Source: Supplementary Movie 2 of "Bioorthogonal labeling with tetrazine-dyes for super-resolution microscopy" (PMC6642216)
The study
The authors characterise 22 tetrazine-dyes that click onto a noncanonical amino acid (TCO*-lysine) placed at a chosen site in a protein, and test them for imaging fixed and living cells.

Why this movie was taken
It tests intracellular labelling in living cells. COS-7 cells express EMTB K87TAG-3xGFP, the microtubule-binding domain of ensconsin (E-MAP-115) carrying TCO*-lysine and three GFPs. They were clicked with 3 µM of the cell-permeable dye H-Tet-SiR for 10 min and filmed in fresh medium by re-scan confocal microscopy. GFP reports the EMTB construct (the legend says green; it looks cyan in the frames); SiR, the clicked dye, is magenta. The supplied frames show one panel, the overlay. This is the detail view; Movie 1 is the overview. Scale bar 5 µm. Playback is stated as 20x; no clock is printed, and the frame interval is not given.

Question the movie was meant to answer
What do the labelled microtubules do over time in a living cell, and how does the signal in the two channels compare?

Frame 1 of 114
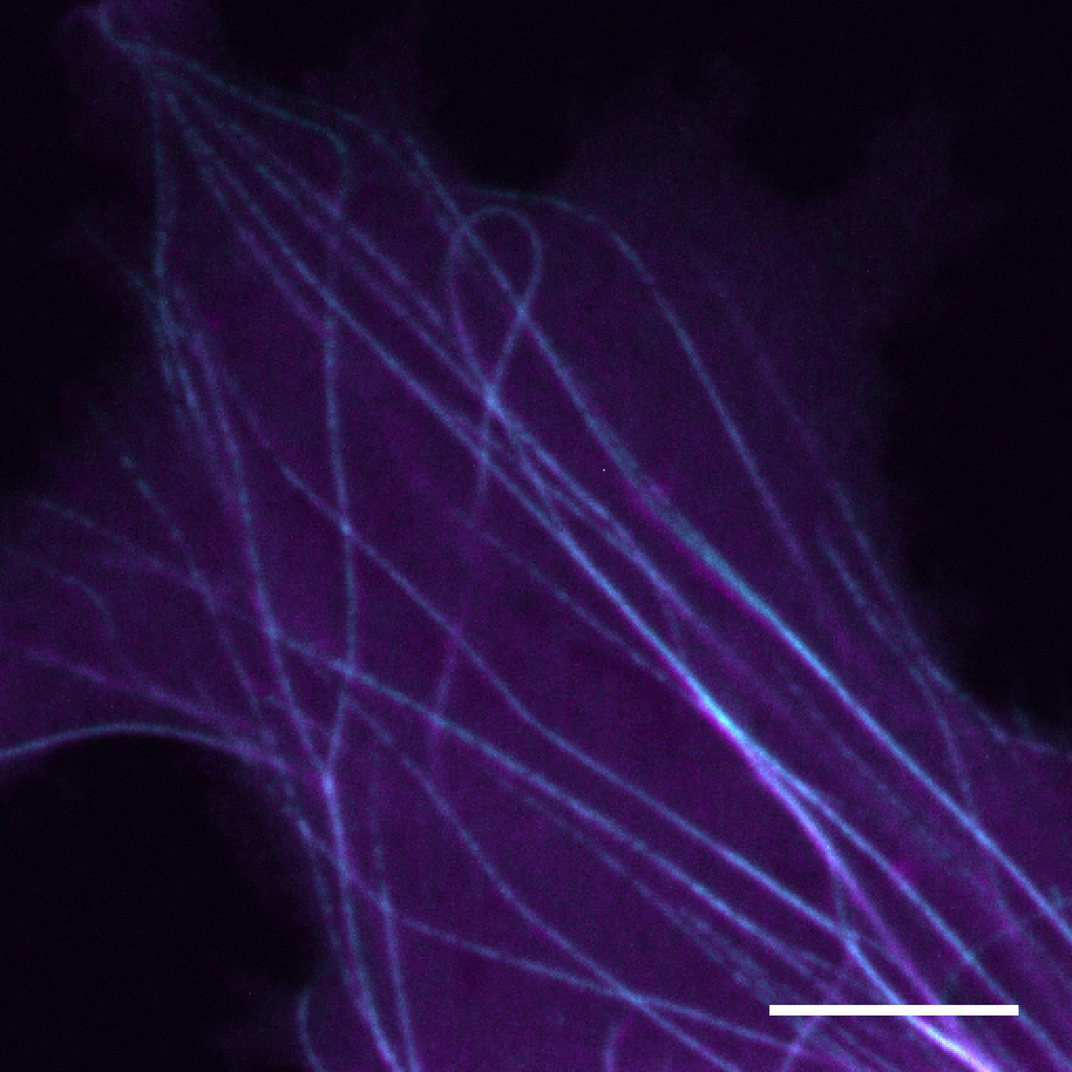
This is the outer part of a COS-7 cell, where microtubules, stiff tubes of α/β-tubulin, reach from the cell body into protrusions. They normally grow and shrink at their plus ends while motors and actin flow slide and bend them. EMTB binds along the lattice and exchanges with a soluble pool, so it decorates whole filaments rather than just growing tips. Reading through the amber codon inserts TCO*-lysine, and H-Tet-SiR clicks onto it. GFP and SiR should therefore mark the same molecules, and the movie tests whether they stay together on microtubules that still move.

In this frame the network is intact and both labels follow essentially the same filaments. Long microtubules run nearly parallel, merge into brighter bundles toward the thicker part of the cell, and converge on a narrow protrusion at the far end. One bends along the concave cell edge and another doubles back in a tight loop about 2 µm across, so forces probably have buckled it. SiR also gives a cytoplasmic haze, stronger than that of GFP, perhaps from unreacted dye or dye bound off target, with some from soluble EMTB. SiR fringes beside some bundles may reflect channel misregistration or movement between exposures, rather than separate binding. Dynamics cannot be judged yet.

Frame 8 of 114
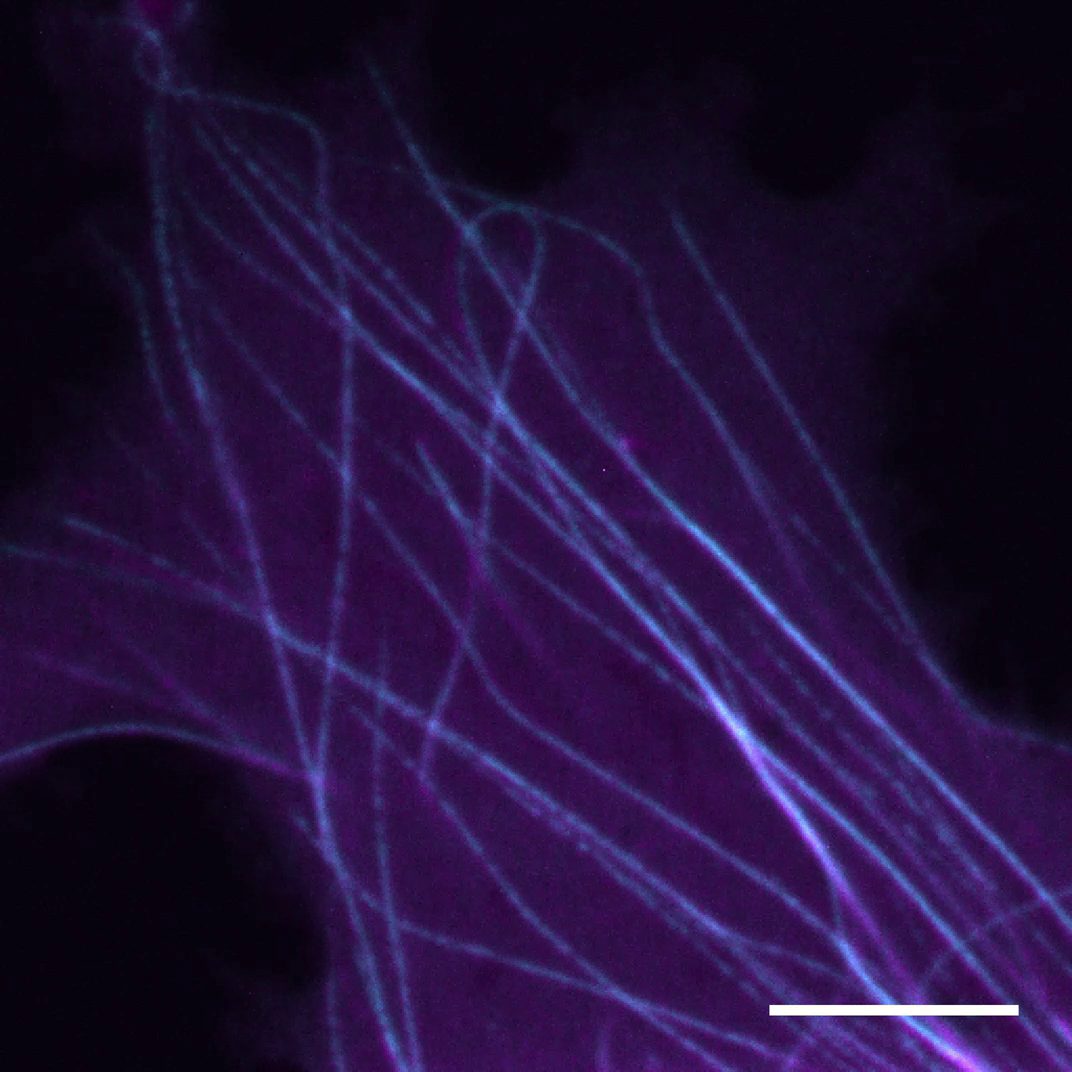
The microtubules are both changing length and bending, while the main bundles stay in place. Near the upper cell edge, one straightens and its end reaches roughly 2 µm farther toward the margin, then holds there, which suits plus-end growth followed by a pause. Another end becomes clear along the flank beside the concave edge, though it may partly have come into focus. On the opposite side, short filaments fade from view, probably by depolymerising.

Where microtubules enter the narrow protrusion, one now forms a loop under 1 µm wide and its neighbour bends more sharply. Growth against the tip, motor sliding or actin flow could each supply the compression. The older, larger loop persists, so that curvature is at least tolerated.

SiR and GFP still share these filaments as they move. The two channels differ by a steady offset of only about 0.06 µm, whereas the wider SiR fringes on the central bundle appear and vanish between frames, so those fringes probably come from filaments moving between the two exposures.

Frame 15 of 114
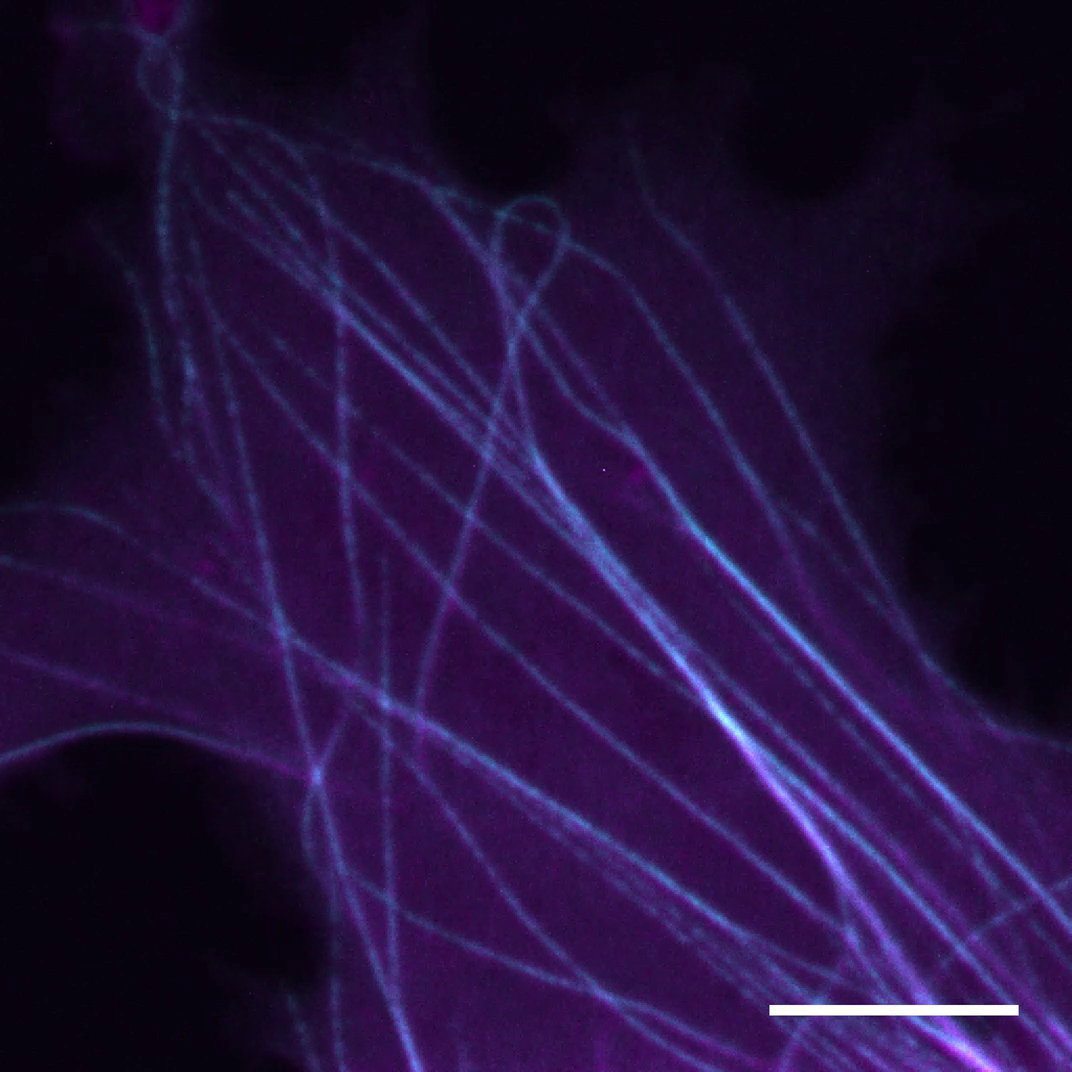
The network is shifting its bends from place to place while filament ends keep growing and shrinking. The microtubule that had reached the upper margin holds, then loses its straight tip over the last few frames. Rapid shortening after catastrophe fits, though its remaining part bends and some of the tip may have been swept along the edge. Its neighbour on the outer flank instead extends almost 2 µm toward the margin, and a short filament inside the cell disappears, probably by depolymerising.

Several curved microtubules straighten, as expected when a stiff elastic rod is released from compression or pulled taut. Meanwhile the large loop narrows to just over 1 µm and the loop at the protrusion neck widens, so the forces are local and changing. In the centre, filaments draw together and the bundle extends outward, perhaps through crosslinkers or motor-driven sliding; excess EMTB might contribute.

SiR and GFP stay together through these movements, supporting a shared label on the lattice.

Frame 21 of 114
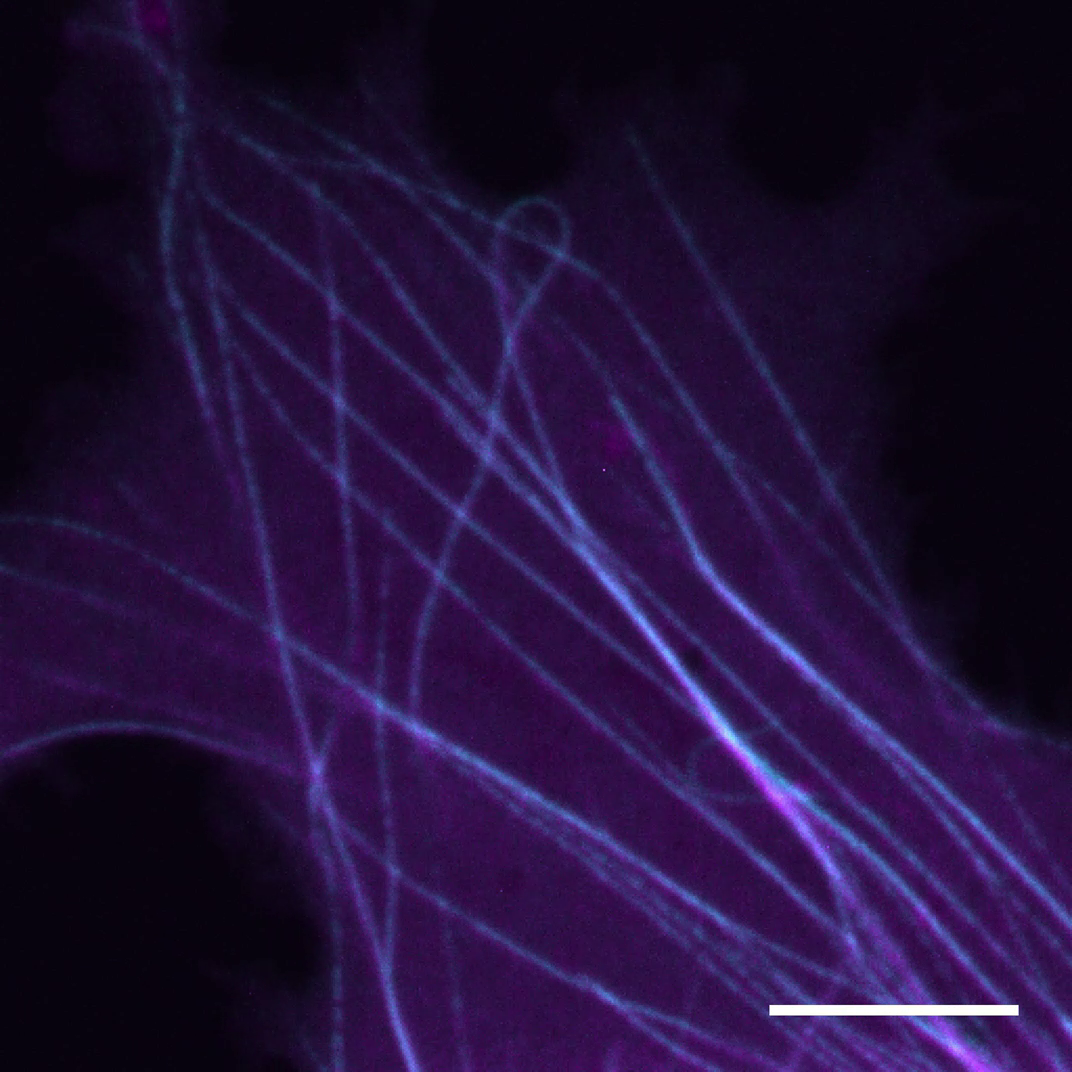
Microtubules are releasing old bends and forming new ones, while at least two clearly depolymerise. In the cell interior, a filament loses about 5 µm over several frames, its end retreating steadily toward the thicker cell body. In the outer part of the central bundle another end slides back about 3 µm along its neighbours, mainly in frames 17–20. That progressive retreat fits shortening after catastrophe better than drift out of focus, and the neighbours that stay behind show that a bundled microtubule still switches on its own.

Beside the central bundle, a filament buckles into a new loop nearly 2 µm across within the last two frames. Such fast, local bending probably comes from motors pushing one microtubule along its neighbours, since plus-end growth would be slow for it. A neighbouring microtubule first hooks over more sharply, then straightens with its end exposed, as if an elastic rod had slipped free of a tether or obstacle; some shortening may contribute. The loop at the protrusion neck has also opened out, whereas the older large loop persists and may be held by attachments.

SiR still follows GFP on stable filaments. At the new loop the two are partly offset, probably because it moves between exposures.

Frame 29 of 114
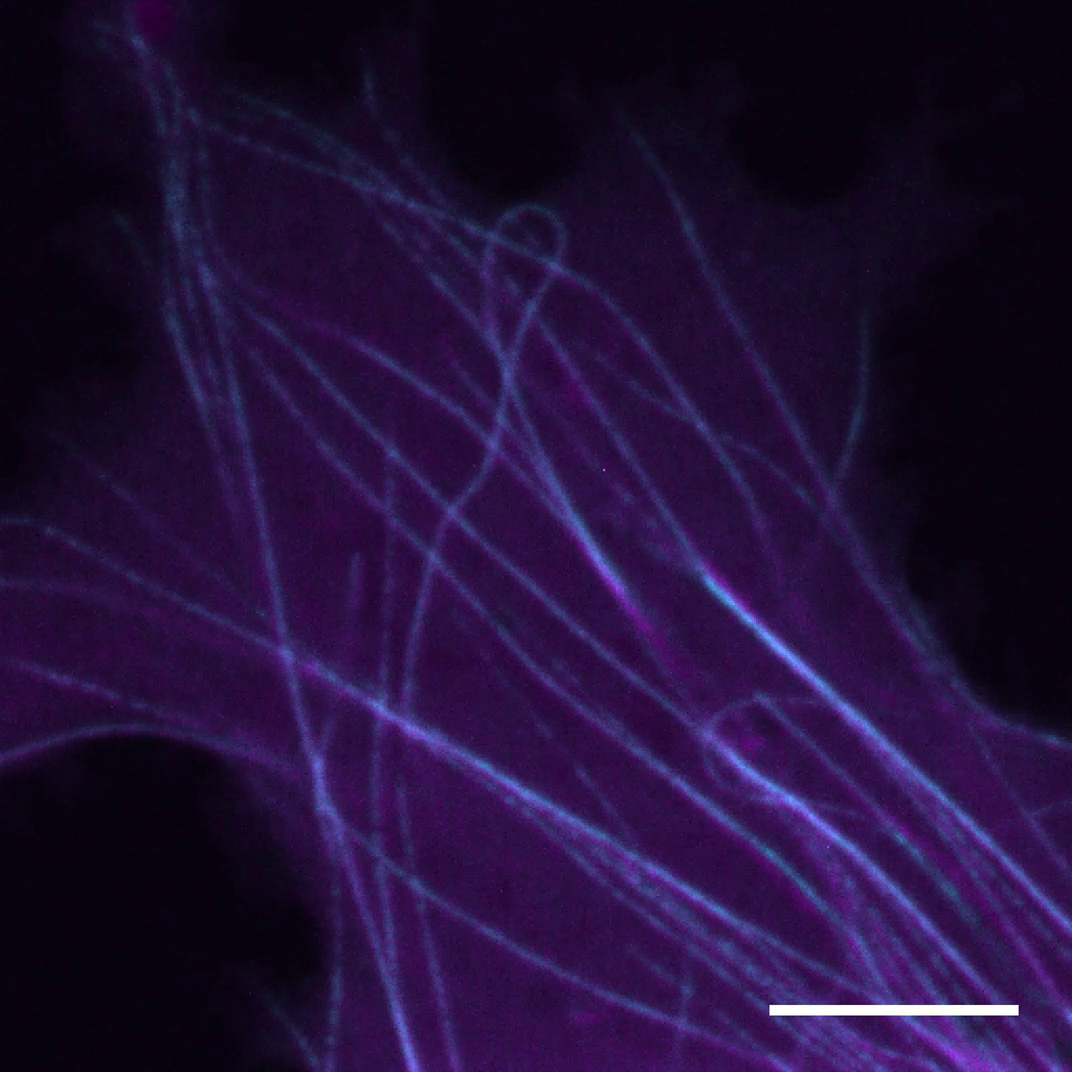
The network keeps turning over by catastrophe and growth while its main bundle comes apart. In the interior, a near-vertical microtubule loses nearly 8 µm as its outer end retreats progressively toward the cell body. Meanwhile, beside the concave flank, a microtubule grows from a short stub and extends over 3 µm toward the margin, as expected of a growing plus end.

The central bundle first kinks at the new loop, then loses its middle stretch, leaving an outer segment and an inner part that hooks around the loop, which persists. Severing, sliding apart or shortening could explain this, but partial loss of focus cannot be excluded. In the neighbouring bundle the exposed end straightens and then retreats step by step, 3–4 µm in all, so it too is probably depolymerising while its bundle partners stay.

As the bundle gives way, SiR lingers where GFP has faded, then largely disappears too. SiR is probably recorded slightly before GFP: across the network each SiR image matches the GFP image before it better than the one after. A focal offset between channels could add to the lag; one tagged protein releasing only its GFP is less likely. Elsewhere the two labels still coincide.

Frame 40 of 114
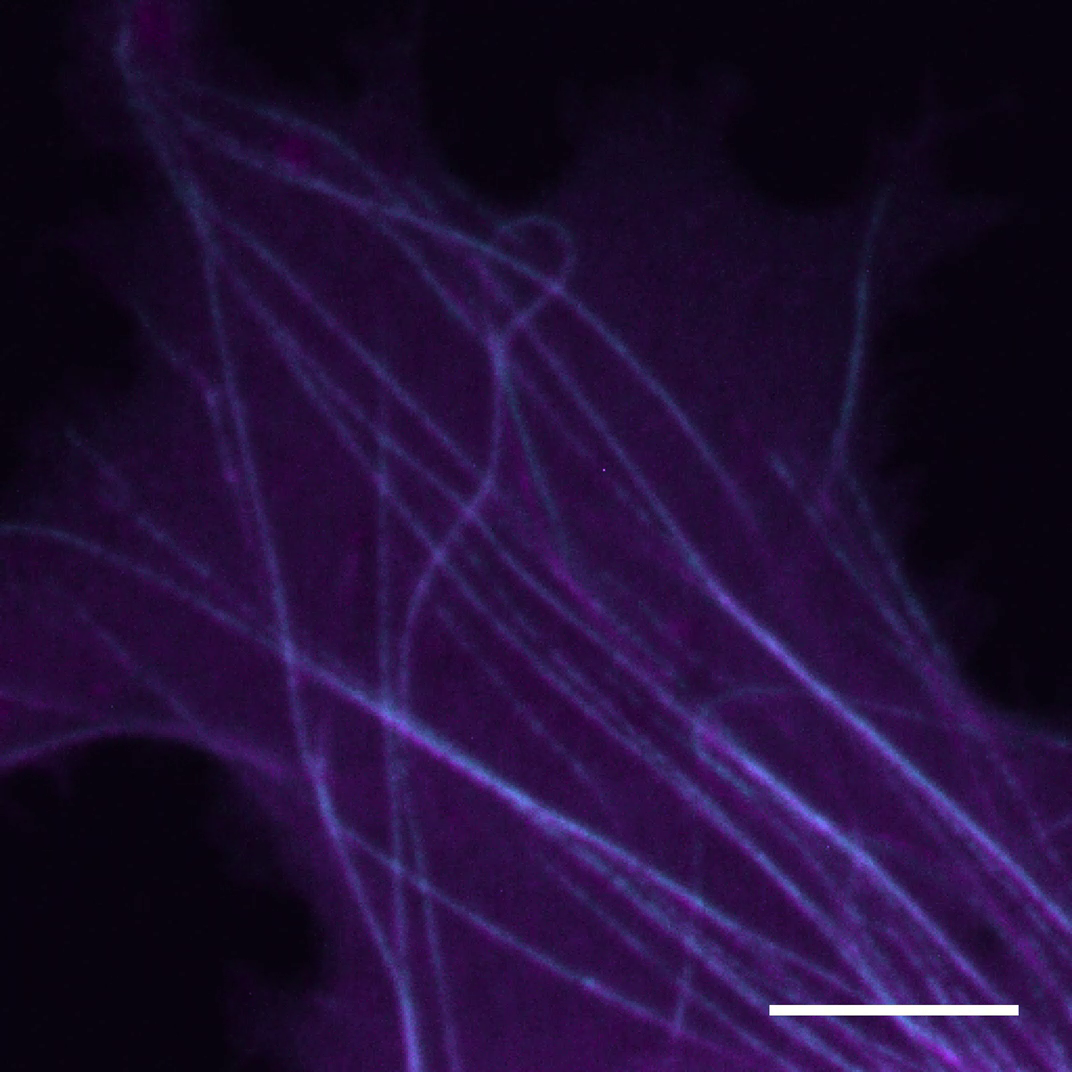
The network is exchanging reach between neighbouring microtubules, as dynamic instability predicts. Beside the outer flank, a long microtubule first holds near the upper margin, then from frame 33 its end retreats inward about 4 µm in three frames and the rest is lost by frame 37, a probable catastrophe with the last part dim or out of focus. An arched filament that crossed beneath it retreats about 4 µm in frames 38–40. The neighbour growing along that flank meanwhile gains over 2 µm, so shortening is not a response shared by the whole cell.

The older large loop pinches sharply, then rounds again as one limb fades. The newer loop by the central bundle also persists, while its thin arm reforms as an arc reaching toward the flank. The central bundle dims in both labels, perhaps as filaments separate or leave focus.

An SiR-rich spot travels over 7 µm toward the protrusion, following filaments past the base of the older loop at frames 30–34, just as the loop pinches; passing cargo may have tugged it. The GFP haze is excluded from this spot almost completely, so it is probably a vesicle or other organelle that holds dye and shuts out soluble EMTB. On filaments, SiR and GFP still coincide.

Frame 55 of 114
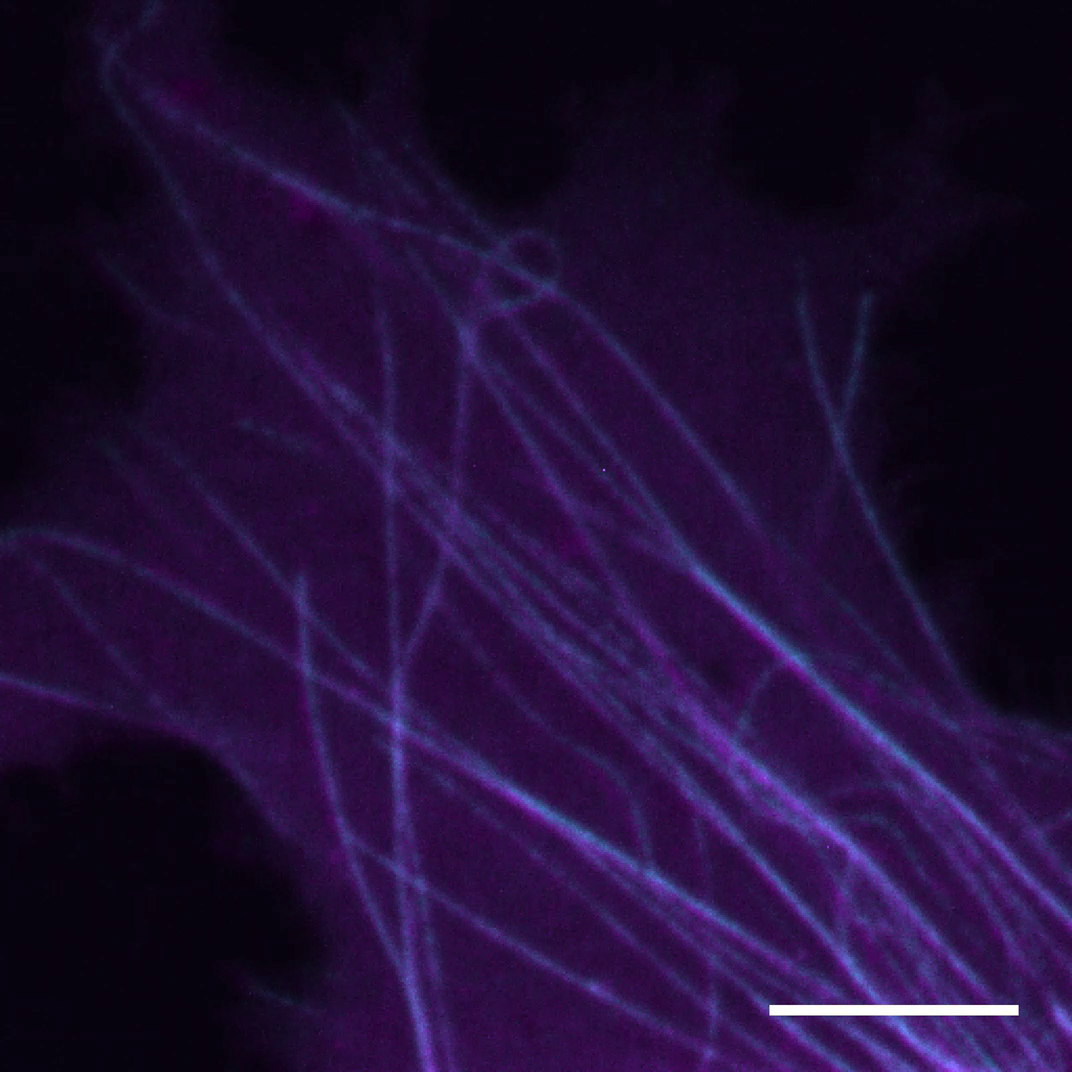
The cell's edge microtubules switch between growth and shortening independently, and one pair on the outer flank trades roles. The filament that had probably retreated earlier now regrows about 4 µm toward the margin, consistent with rescue. Its neighbour first extends slightly, then abruptly loses over 3 µm. On the opposite side, the long microtubule reaching the narrow protrusion stays intact at first, then its outer end withdraws step by step, losing about 7 µm; this fits catastrophe followed by depolymerisation, with some bending along the way.

In the centre, filaments again span the gap in the bundle, probably by regrowth or sliding, though return to focus could contribute. The hairpin there opens into a wider arc, while the older loop tightens to about 1 µm. A thin interior filament now curves sharply beside a bundle, as if pushed end-on against it or pulled by motors.

SiR and GFP shorten and lengthen together at these ends, so both continue to report EMTB on the dynamic lattice.

